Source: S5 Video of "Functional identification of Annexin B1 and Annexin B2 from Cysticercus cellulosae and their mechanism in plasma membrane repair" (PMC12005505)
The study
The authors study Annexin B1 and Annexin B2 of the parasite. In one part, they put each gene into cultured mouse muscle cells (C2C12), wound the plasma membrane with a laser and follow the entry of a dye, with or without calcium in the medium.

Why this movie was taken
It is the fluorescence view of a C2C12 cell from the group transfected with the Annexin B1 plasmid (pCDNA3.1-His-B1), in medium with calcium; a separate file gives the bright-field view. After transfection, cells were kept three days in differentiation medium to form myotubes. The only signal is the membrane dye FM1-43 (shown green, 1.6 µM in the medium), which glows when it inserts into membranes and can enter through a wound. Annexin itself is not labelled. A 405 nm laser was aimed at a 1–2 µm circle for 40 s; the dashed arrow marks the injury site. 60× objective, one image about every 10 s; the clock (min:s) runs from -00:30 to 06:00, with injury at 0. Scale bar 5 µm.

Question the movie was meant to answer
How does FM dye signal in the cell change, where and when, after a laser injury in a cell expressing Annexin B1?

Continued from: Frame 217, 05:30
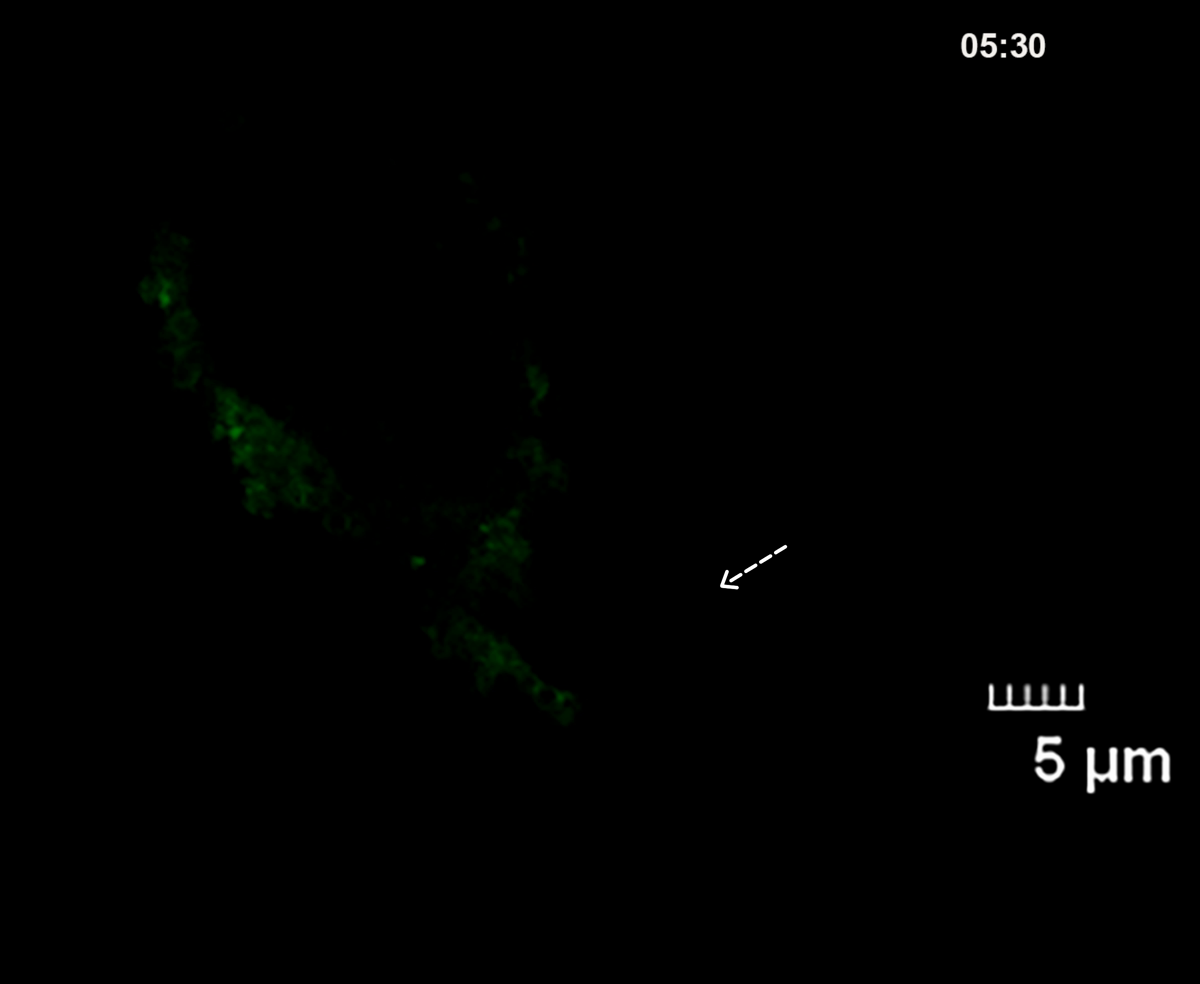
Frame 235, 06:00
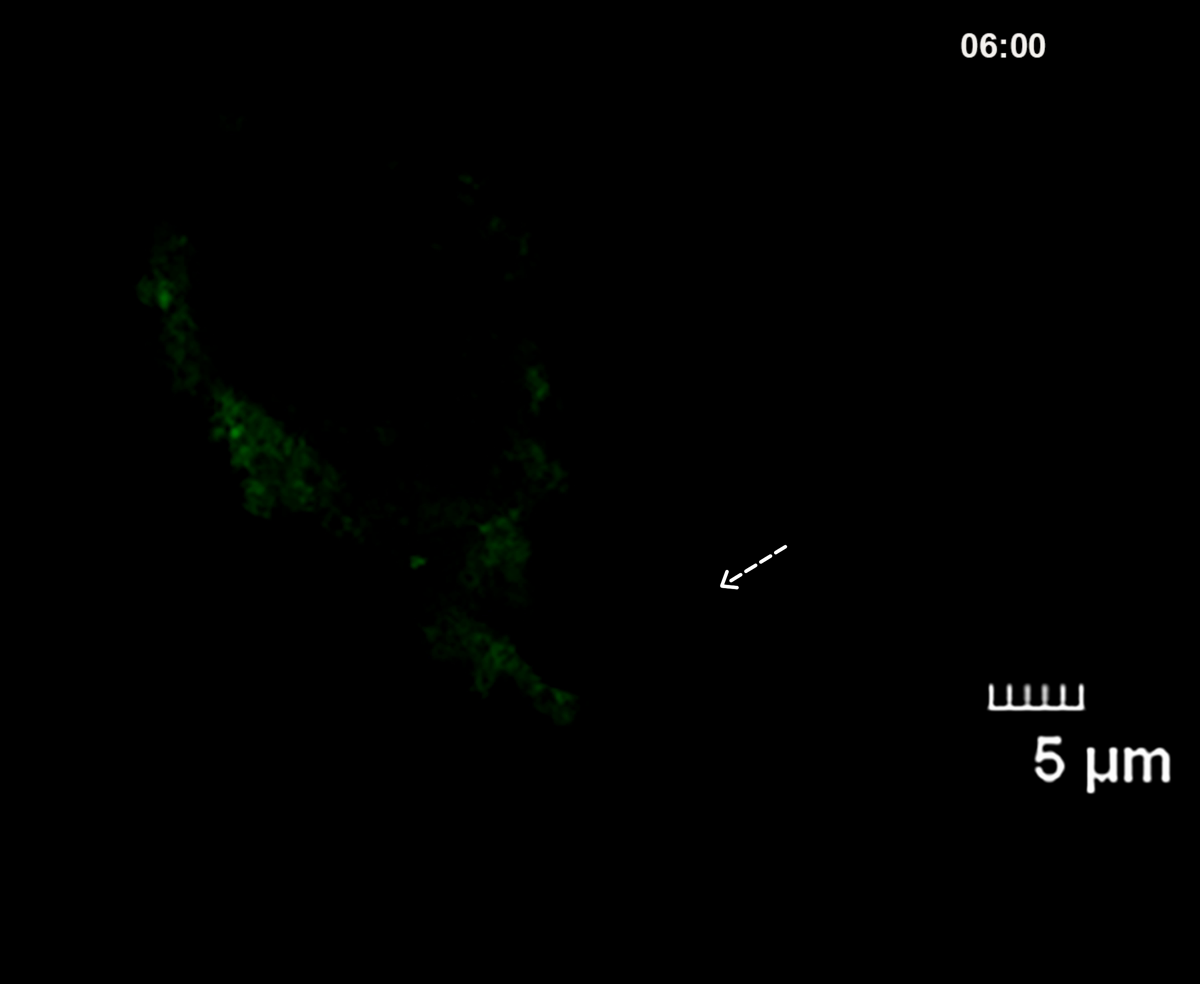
The muscle cell ends the recording with FM1-43 still rising: total signal grows by about 17% over these 30 s, at least as fast as in the previous 30 s, so there is no plateau. The patch at the base of the wounded bleb gains about 20%, the largest cluster about 12%. By the usual reading of this assay, resealing is shown by dye entry levelling off, and that has not happened by 6:00. Slow entry through an imperfect seal would fit, and so would continued endocytosis or dye spreading among membranes of a cell already sealed.

The fine pattern changes from frame to frame: the hollow profile at the tip of the nearest membranes is large at 5:40 and much less clear by 6:00, while the clusters stay put. Small vesicles shifting or slight focus changes could do this, so these rings are only tentatively vacuoles.

The bleb remains clear and dark in FM1-43, with its rough bulge still at the target in the bright-field view. The wound was real, but its closure is not shown, and this single cell cannot tell whether Annexin B1 sealed the membrane.

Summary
An intact muscle membrane keeps FM1-43 out; a tear should let the dye reach internal membranes until calcium-triggered repair, aided by annexins in other muscle cells, closes it. The target here is the rim of a large clear bleb, seen in the bright-field view. It holds almost no membrane to stain, so it stays dark throughout. Before injury, dye marked a few membranes 11–33 µm away and rose slowly. At 00:00 the bleb rim was roughened at the target, the bleb had shrunk, and its contents began to lose their optical difference from the medium, so the membrane was very probably breached. FM1-43 signal fell by about 99% at the same moment, probably by bleaching. It returned from about 0:50, passed its pre-injury level near 3:30 and kept rising to 6:00, ending at about three times that level, in cytoplasmic membranes around an unstained nucleus.

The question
After injury FM1-43 first nearly vanished, then rose steadily for more than five minutes in the organelle-rich cytoplasm, including a newly stained patch at the base of the wounded bleb about 11 µm from the target. No front spread from the wound and no plateau was reached. Frames -00:10, 00:00, 3:50 and 6:00 show this best. The movie answers where and when; it does not separate wound entry from refilling of bleached membranes and endocytosis. In the paper's other single-cell movies the end signal is about 7 times the pre-injury level in an ordinary cell with calcium, about 28 times without calcium, where dye spreads from the wound within 20–50 s, and about 10 times with Annexin B2. The smaller rise here fits limited entry, but one cell per group, different baselines and a wound in an organelle-free bleb prevent crediting Annexin B1.

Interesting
First, the laser hit a bleb whose contents gradually lost their contrast with the medium, keeping about 60% of the shading at 00:00, 40% at 1:00 and under 20% at 3:00. This may report leakage through an open wound better than FM1-43 does; flattening or mixing with the cell body is the alternative. Confidence is high for the change, moderate for leakage. A soluble cytosolic dye would test it.

Second, membranes beside the bleb shifted 1–2 µm between -00:10 and 00:00 while the nucleus moved about 0.2 µm. The bright-field view shows the cell body carried along as the bleb shrank, so this is real deformation. Confidence is high for the shift; pressure release, as opposed to contraction after calcium entry, is a guess. A calcium indicator would help.

Third, the loss of FM1-43 signal at 00:00 recurs in the calcium control, the calcium-free control and the Annexin B2 cell, but spares a neighbour about 40 µm from the calcium-free wound. Bleaching by the injury laser is likely, and it would blur every early reading of dye entry. Confidence is moderate; a laser exposure beside an unwounded cell would test it.

